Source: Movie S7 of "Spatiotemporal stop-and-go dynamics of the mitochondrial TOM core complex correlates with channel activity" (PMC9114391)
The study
The authors purify the TOM core complex, the dimeric two-pore protein import channel of the mitochondrial outer membrane, from Neurospora crassa. They place it in an artificial lipid membrane resting on a thin agarose film and follow single molecules without electrodes or labels on the protein.

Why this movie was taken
It compares membranes on non-modified agarose (top row) and on Ni-NTA-modified agarose (bottom row), which is designed to bind the His-tag on the Tom22 subunit. Left panels: TIRF images of the calcium dye Fluo-8; each bright spot marks calcium flowing through one complex. Boxes label spot brightness as high (S_H, green), intermediate (S_I, yellow) or low (S_L, red). Right panels: tracked positions accumulating over time, green for S_H and yellow for S_I; S_L seems not to be plotted. Recorded at 47.5 frames per second; the printed clock runs from 0 to 30 s (read as seconds and hundredths). Scale bar 10 µm.

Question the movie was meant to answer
How do the position and brightness of individual spots behave over time on each support, and do the two supports differ?

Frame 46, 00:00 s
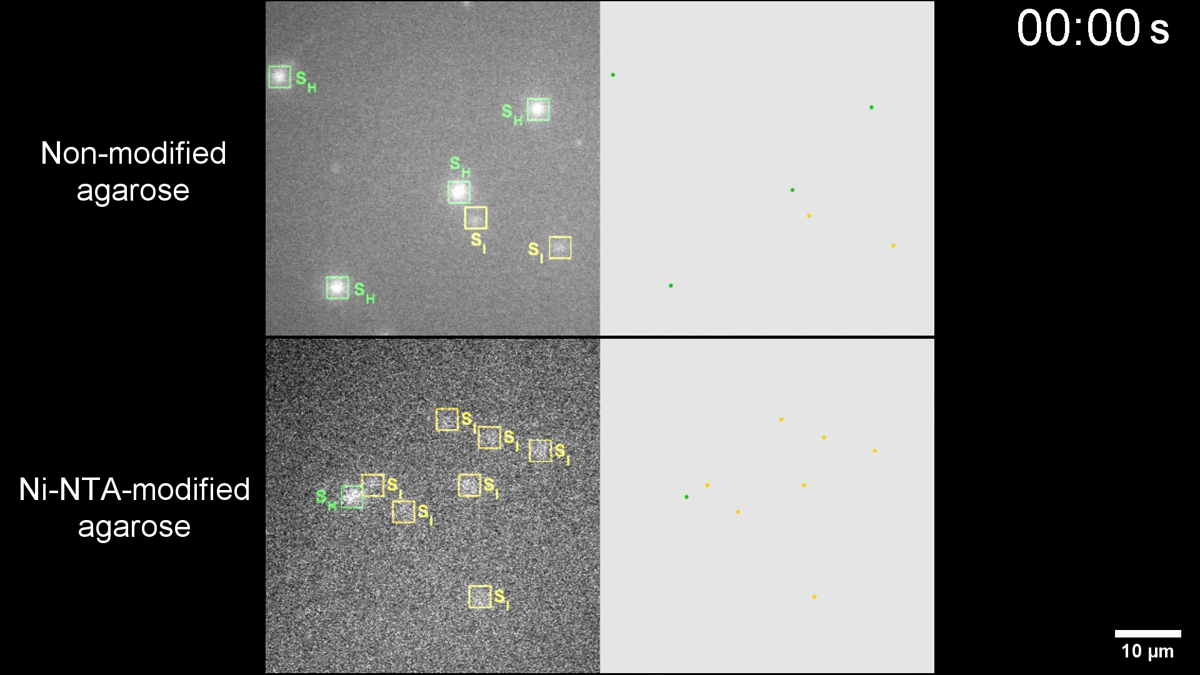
Each spot is a plume of calcium-bound Fluo-8 at the mouth of a single TOM core complex, the gate through which nearly all nuclear-encoded mitochondrial proteins enter. From structural work, two Tom40 β-barrels form its pores, held together by two Tom22 subunits with small Tom proteins around them. In the cell, precursor proteins thread through these pores; here calcium ions run down their gradient instead, and TIRF detects the dye they bind close to the membrane. Brightness therefore reports how much calcium a complex passes. Two pores suggest a reading to test: S_H may be both open, S_I one, and S_L neither.

In the fluid bilayer a complex should diffuse freely unless something beneath holds it, and Ni-NTA offers such a hold through the His-tag on Tom22. The experiment asks whether movement and conductance are linked.

At the start, all labelled complexes are passing calcium. On plain agarose four are in S_H and two in S_I; on Ni-NTA agarose one is in S_H and seven in S_I. This is a single instant with few molecules, and the noisier lower recording rules out comparing raw brightness between rows. Each track is still one point, so mobility is unknown.

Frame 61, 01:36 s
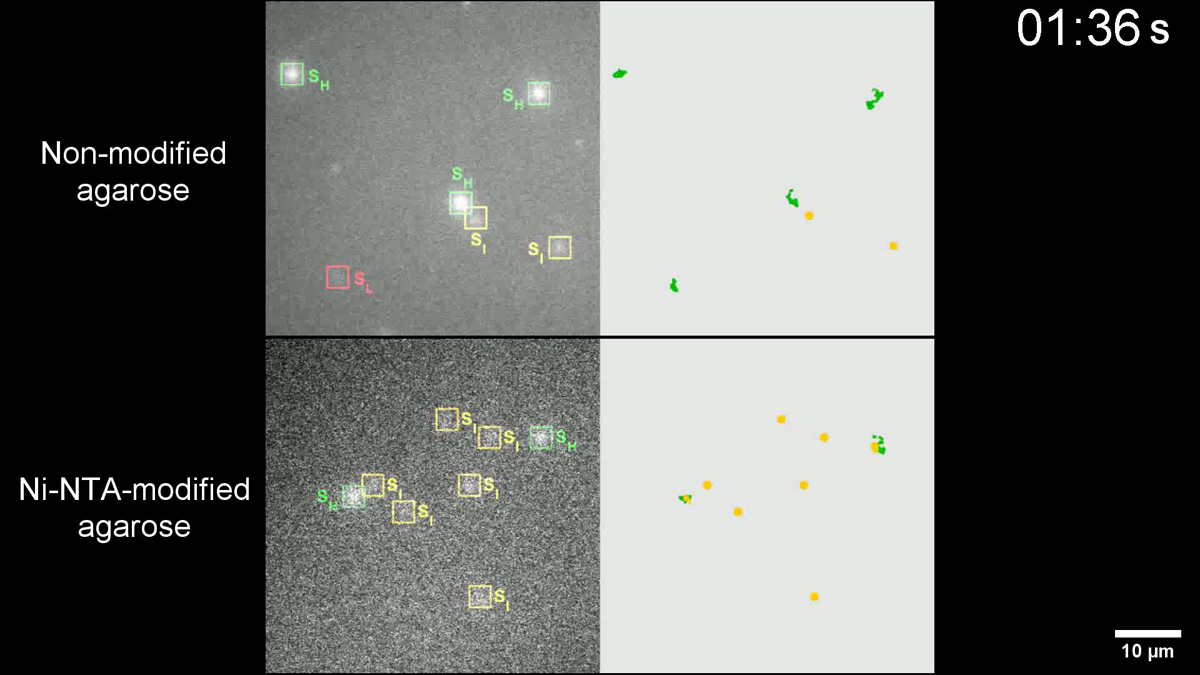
In this first 1.6 s (the clock's last two digits count sixtieths), moving and passing calcium mostly go together. On plain agarose the S_H complexes wander along irregular paths, up to about 2.6 µm from where they began, as expected for diffusion in a fluid bilayer, while both S_I complexes stay in place. The link is not strict: the mobile complex beside the held one reads S_I for a single 0.1 s frame at 00:06 and again at 00:25, yet keeps wandering, so one pore probably flickered shut without lasting arrest. Its held neighbour drops to S_L at 00:19 and is back in S_I by 00:38 at the same place, so it probably stayed held while its remaining pore shut and reopened. Another S_H complex falls to S_L from 01:16; its dimness leaves its mobility uncertain.

On Ni-NTA agarose six complexes stay fixed in S_I. A seventh is already in S_H by 00:06 and roams about 2 µm, so its first S_I reading does not show a hold. The original S_H complex keeps within about 1 µm, with one S_I frame. Held S_I complexes on plain agarose suggest a grip independent of nickel, perhaps Tom22 touching the gel. Whether stopping closes a pore or closure permits stopping is still unresolved.

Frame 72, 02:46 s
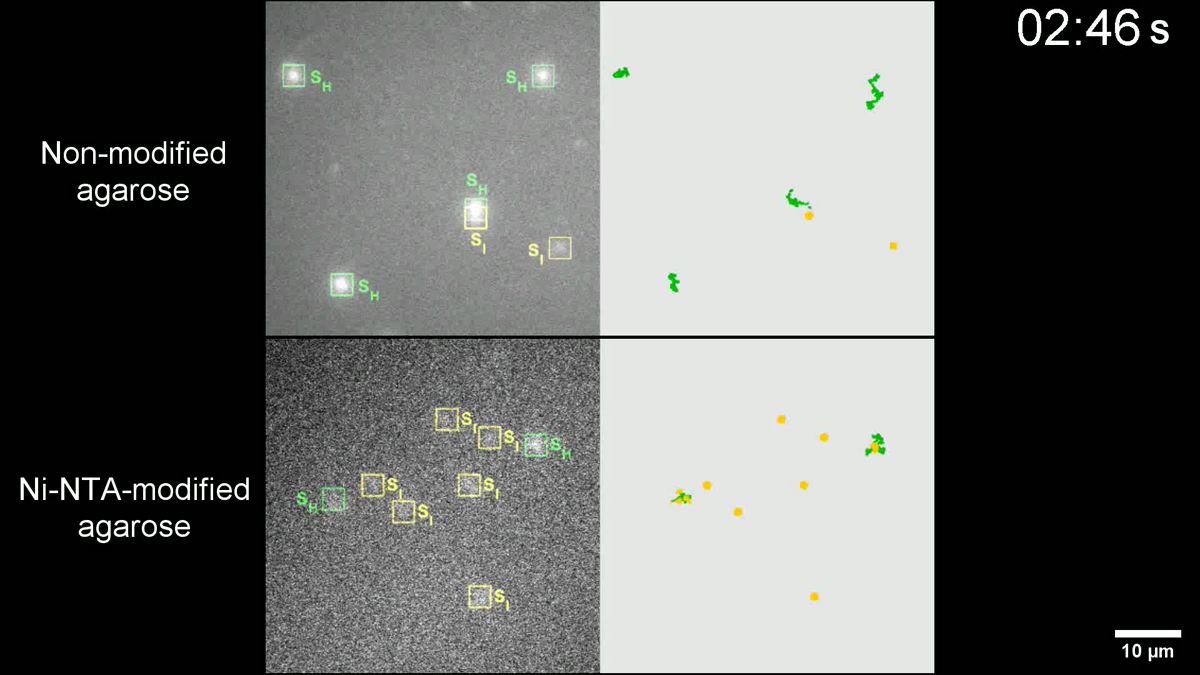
The dim complex on plain agarose was only briefly shut: it is back in S_H by 01:42, about 0.4 s after it faded and about 0.6 µm away, with no S_I step seen, so both pores probably reopened almost together. It then resumes wandering. The other S_H complexes keep diffusing, though unequally: one ends nearly 3 µm from its position at 01:36, another stays within about 0.6 µm of its start while fully conducting. A third drifts to within about 1.5 µm of a held S_I complex, which does not shift; their Fluo-8 plumes now overlap.

On Ni-NTA agarose six complexes remain fixed in S_I, as expected for lasting capture by the His-tag. The two mobile ones dip to S_I for only one 0.1 s frame at a time (02:01 in one, 02:08 and 02:27 in the other), at scattered points along tracks that stretch 2 to 3 µm. These are better read as brief pore flickers in moving complexes than as holds. That weakens a strict "S_I means stationary" rule: only prolonged S_I has so far coincided with arrest, and the order of stopping and closing remains unresolved.

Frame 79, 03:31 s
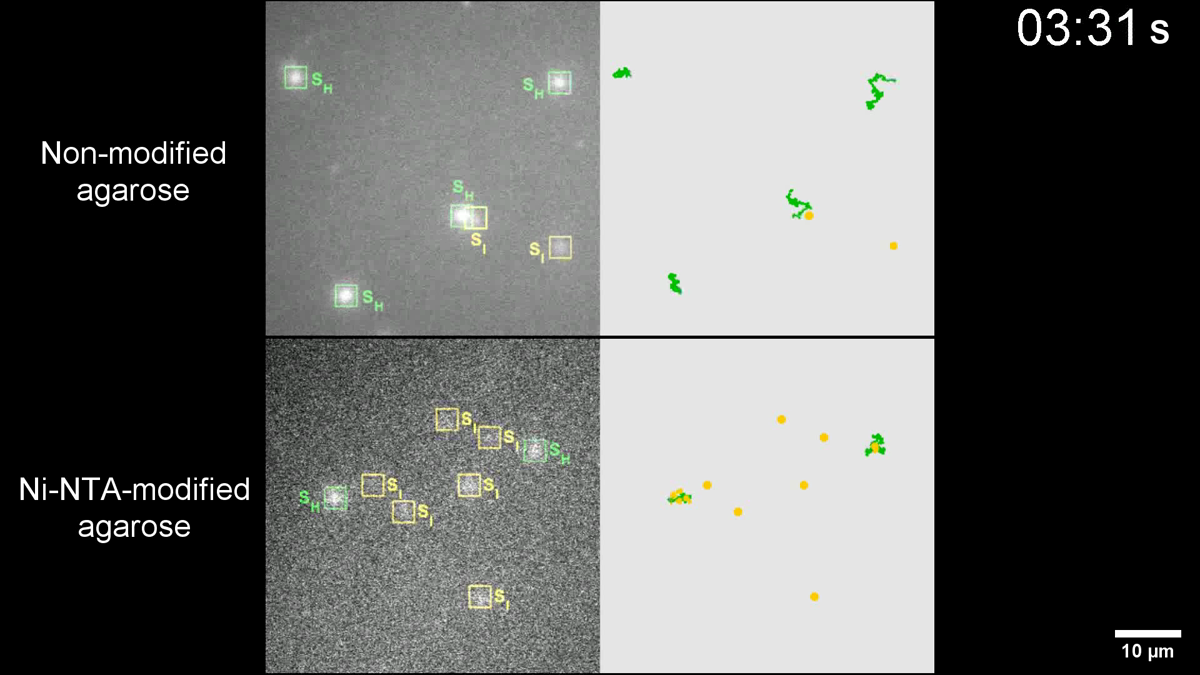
The two populations persist: complexes in S_H keep diffusing and those in S_I stay held. On plain agarose one S_H complex travels about 2.5 µm, extending its track. The one that drifted beside a held S_I complex now slides past to about 2 µm away, leaving the other in place, so the encounter caused neither lasting association nor release. Two moving complexes dim at 03:25 while still labelled S_H and recover by the next frame, one by more than half and the other only slightly. In the first, a pore may have flickered shut without lasting arrest, but so short a dip could also be a detection effect.

On Ni-NTA agarose one mobile S_H complex drops to S_L at 02:59 and is back in S_H by 03:05, within about 1 µm. Both pores probably closed and reopened in about 0.1 s, with no S_I step seen. The other mobile complex dips to S_I for a single frame at 03:12. The six captured complexes neither move nor return to S_H, as expected if the Tom22 His-tag hold outlasts this interval.

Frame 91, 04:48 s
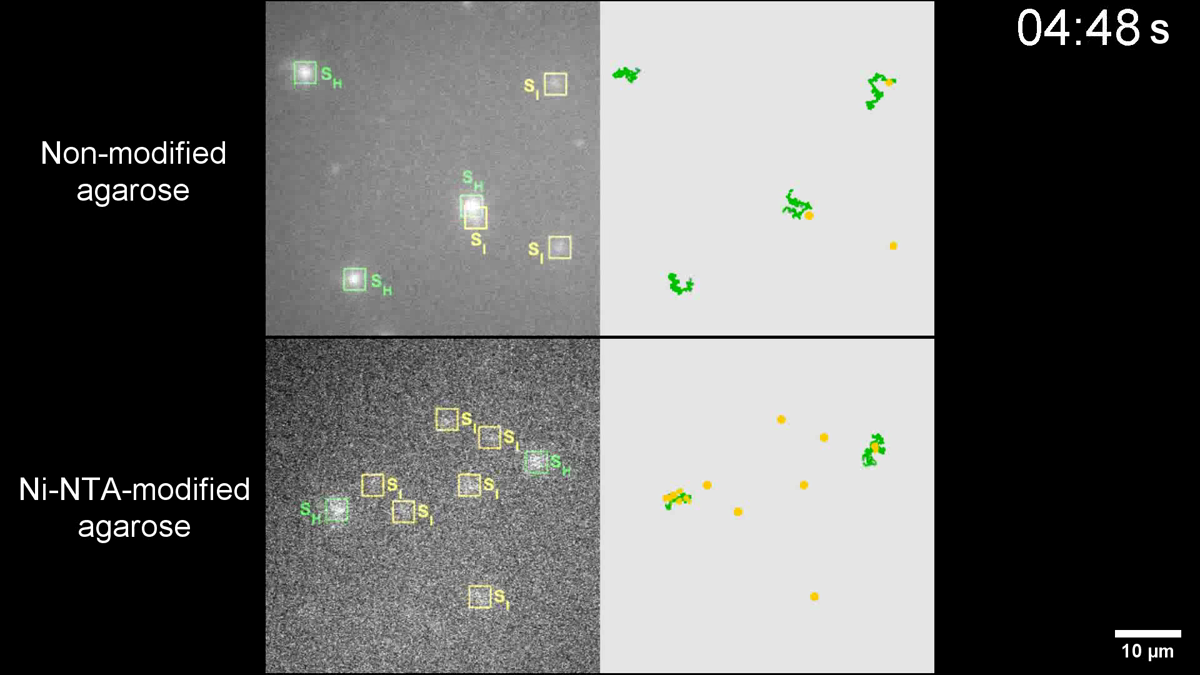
On plain agarose a freely moving complex is now captured. It roams in S_H, comes within about 0.3 µm of its final site by 03:37 while still bright, reads S_I from 03:57, then stays in place and in S_I through 04:48. Stopping may therefore have come 0.2 to 0.3 s before the loss of conductance, although a diffusing complex can pause that long by chance. With no nickel beneath it, this strengthens the case for a direct grip, perhaps Tom22 on the gel, that shuts one pore.

Two other complexes there also read S_I at 03:57, but for one 0.1 s frame and after moving 0.8 to 1.1 µm in the preceding step, so these are probably pore flickers. The fourth stays bright, arguing against a field-wide dimming. The complex near the held one blinks off to S_L at 04:29 for one frame. The S_H complexes diffuse on, one by nearly 3 µm.

On Ni-NTA agarose one complex flips S_I–S_H–S_I within about 0.7 µm, then moves almost 2 µm once back in S_H. The other shows one S_I frame at 03:37 between steps that carry it over 1 µm. Six stay locked.

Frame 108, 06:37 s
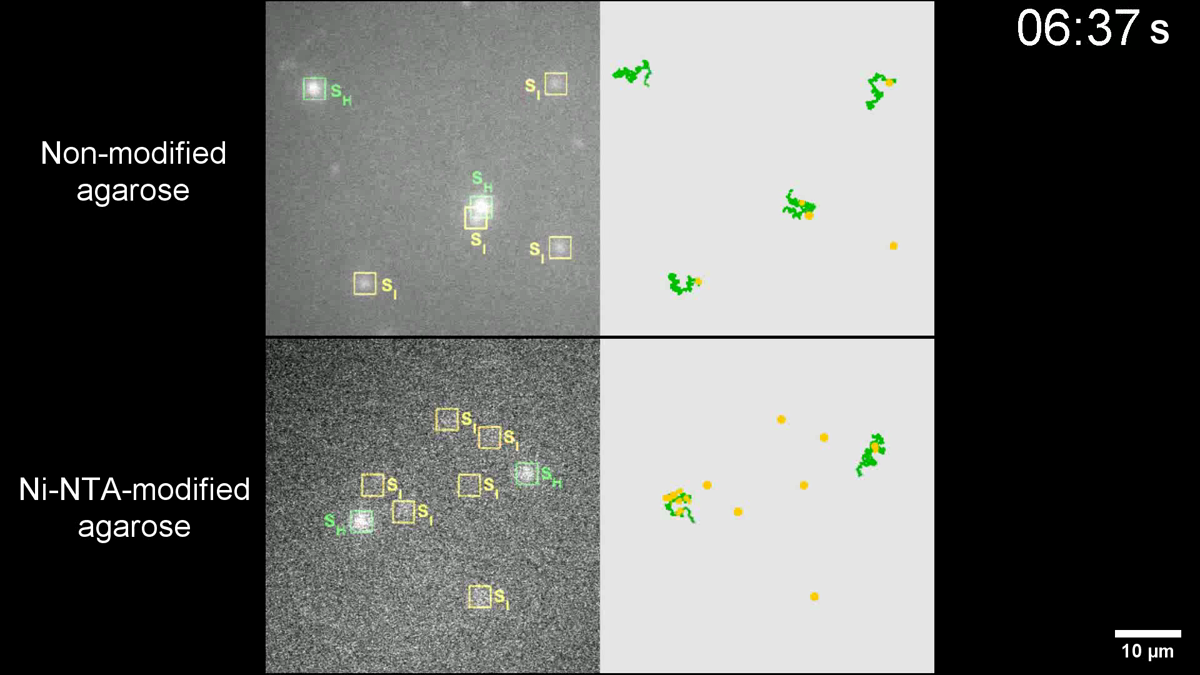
A second complex on plain agarose is captured and loses conductance. It wanders in S_H, sits within about 0.3 µm of its final site at 05:13 and 05:20 while fully bright, then reads S_I from 05:26 and stays there for over a second. Again it seems to stop about 0.2 s before it dims, as in the first capture, though a chance approach cannot be excluded. The coupling has repeated without nickel. The complex captured earlier remains in place; one isolated S_H label at 05:58, without obvious brightening, is not convincing reopening.

Another mobile S_H complex overlaps a held S_I complex and moves off again, leaving it unmoved, so proximity alone does not transfer the arrest.

On Ni-NTA agarose both mobile complexes diffuse on in S_H, one by about 4 µm despite a near-blackout of about 0.2 s from 05:39, probably a brief closure. Six stay anchored, yet one brightens to a peak around 05:26–05:39 and then fades to about a quarter of that by 06:37, all without moving. Its conductance apparently varies while tethered, suggesting that anchoring favours closure rather than locking one level. Another reads S_L for a single frame at 06:24.

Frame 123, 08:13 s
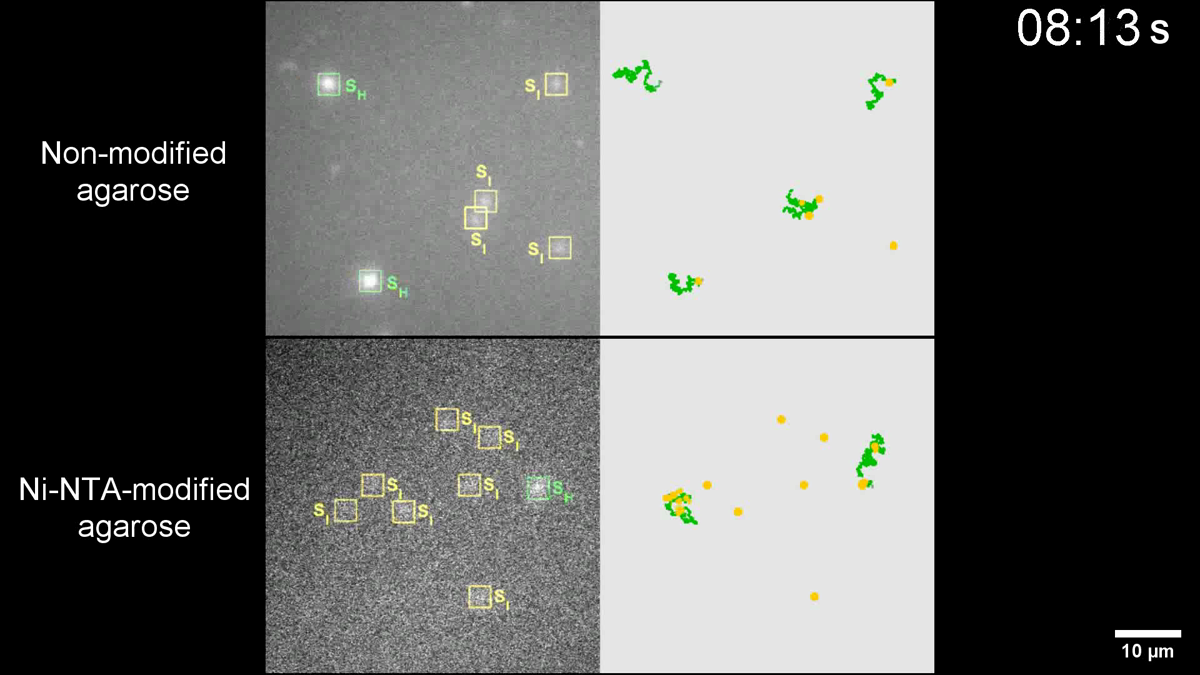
Capture on plain agarose now proves reversible. One of the two complexes seized earlier stays put in S_I until 08:06, a hold of about 2.8 s, then is back in S_H and about 0.8 µm away at 08:13. Its channel was therefore neither lost nor permanently damaged, and release and reopening fall within 0.1 s, too close to order. Meanwhile the mobile complex beside the held one is bright until 07:09, when it already sits within about 0.2 µm of its final site, reads S_I from 07:15, and stays there: a third arrest coupled to dimming without nickel. Another diffuses on in S_H.

On Ni-NTA agarose one roaming complex steps down and up again: S_H, then S_I at 06:50, S_L at 06:56, S_I from 07:02 to 07:22, and S_H by 07:28. This staircase fits two pores shutting and reopening one at a time. It still shifts by up to about 0.7 µm between S_I frames, so no clear pause accompanies it. The other mobile complex blinks to S_L twice, one frame each (06:50 and 07:34), then reads S_I from 08:00 and has barely moved by 08:13, too briefly to call lasting capture. The six anchored complexes stay in S_I, so release from this support remains rarer.

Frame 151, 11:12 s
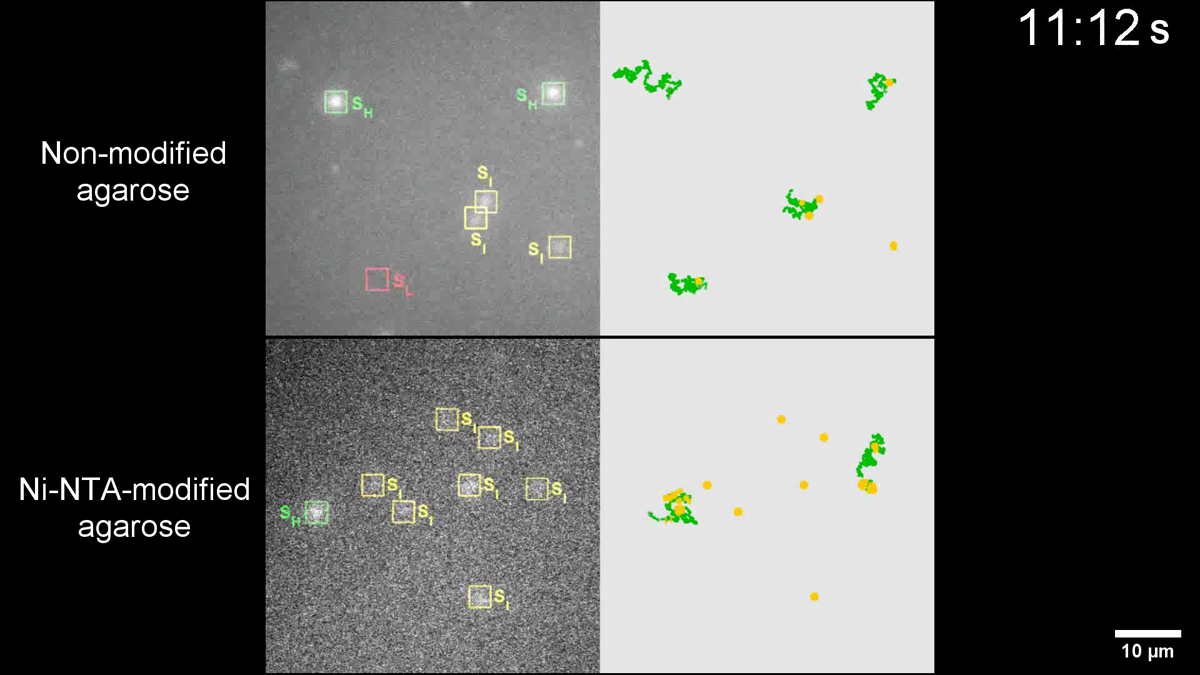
Release on plain agarose repeats. The first complex captured there, held in S_I since 03:57, stays put until 10:08, then is in S_H and about 1 µm away at 10:15. A pore therefore reopened after more than 6 s, again with regained movement. The complex freed earlier roams as far as 3 µm in S_H, then falls to S_L at 11:00. Both pores have probably closed, though loss from the membrane cannot yet be excluded. The newly released complex also blinks to S_L at 11:00, for one frame. The third captured complex remains beside its held neighbour.

On Ni-NTA agarose the right-hand mobile complex is arrested: S_I from 09:04, it stays fixed for 2 s. It already sat within about 0.3 µm of this site from 08:45 to 08:58 while fully in S_H, hinting that stopping preceded closure, although a chance return is possible. The other mobile complex stays dim and within about 1 µm until 08:45, a hold of about 0.8 s, then roams over 4 µm in S_H with single-frame S_I dips. From about 10:47 it stops again, within about 0.3 µm, this time bright in S_H apart from one S_I frame. The six anchored complexes remain in S_I.

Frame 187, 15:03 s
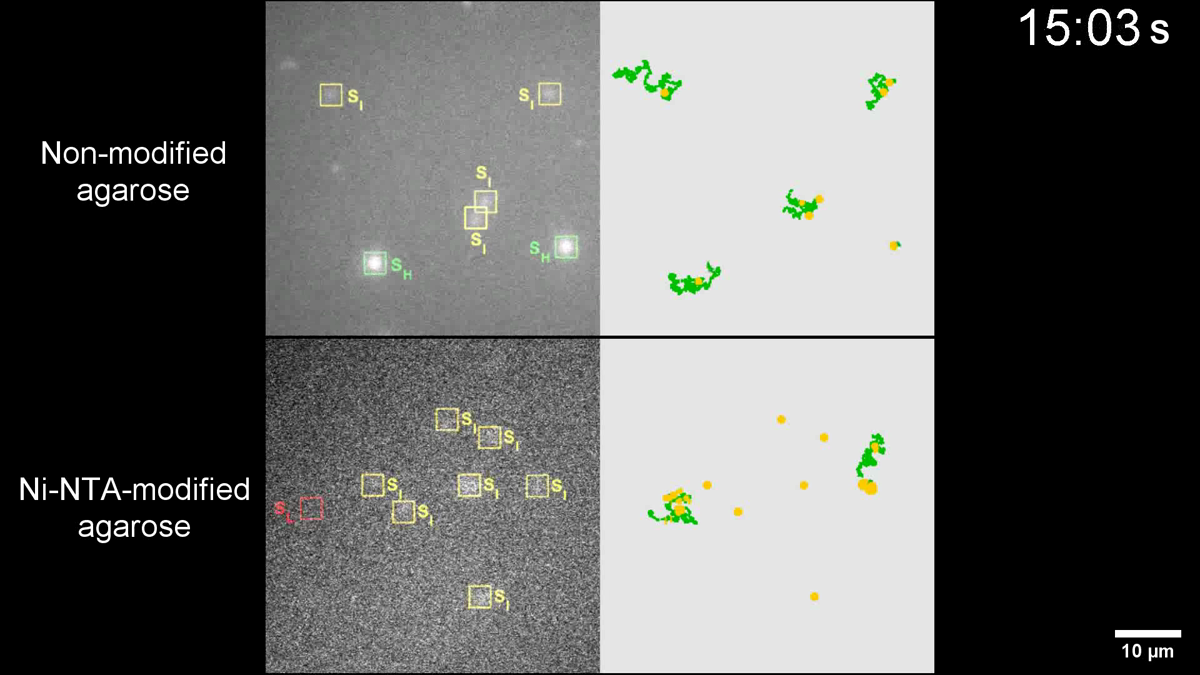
On plain agarose, long arrest, full closure and release all prove reversible. The complex that fell to S_L is back in S_H by 12:17, about 1 µm from where it was last bright, so it had not left the membrane; both pores probably shut for about 1.3 s and reopened. The complex freed at 10:15 is recaptured in S_I at 11:38, roughly 1.5 µm from its first site. It stays there for over 3 s, so the hold does not need one particular spot in the gel. A long-mobile neighbour stops in S_I at 11:57 and also stays. Most strikingly, a complex held since the start is in S_H at 14:37, still within about 0.2 µm of its site, and about 1 µm away one frame later. Its second pore was functional after more than 14 s of arrest and reopened no later than it let go.

On Ni-NTA agarose the newly arrested complex remains fixed, joining the six anchored ones, one of which brightens by about half without moving. The last mobile complex separates arrest from dimming: it stays within about 0.3 µm until 12:10 while bright in S_H, about 1.3 s in all and longer than free diffusion should allow, then drops straight to S_L at 12:17 and stays dark. Prolonged closure or loss from the membrane both remain possible.

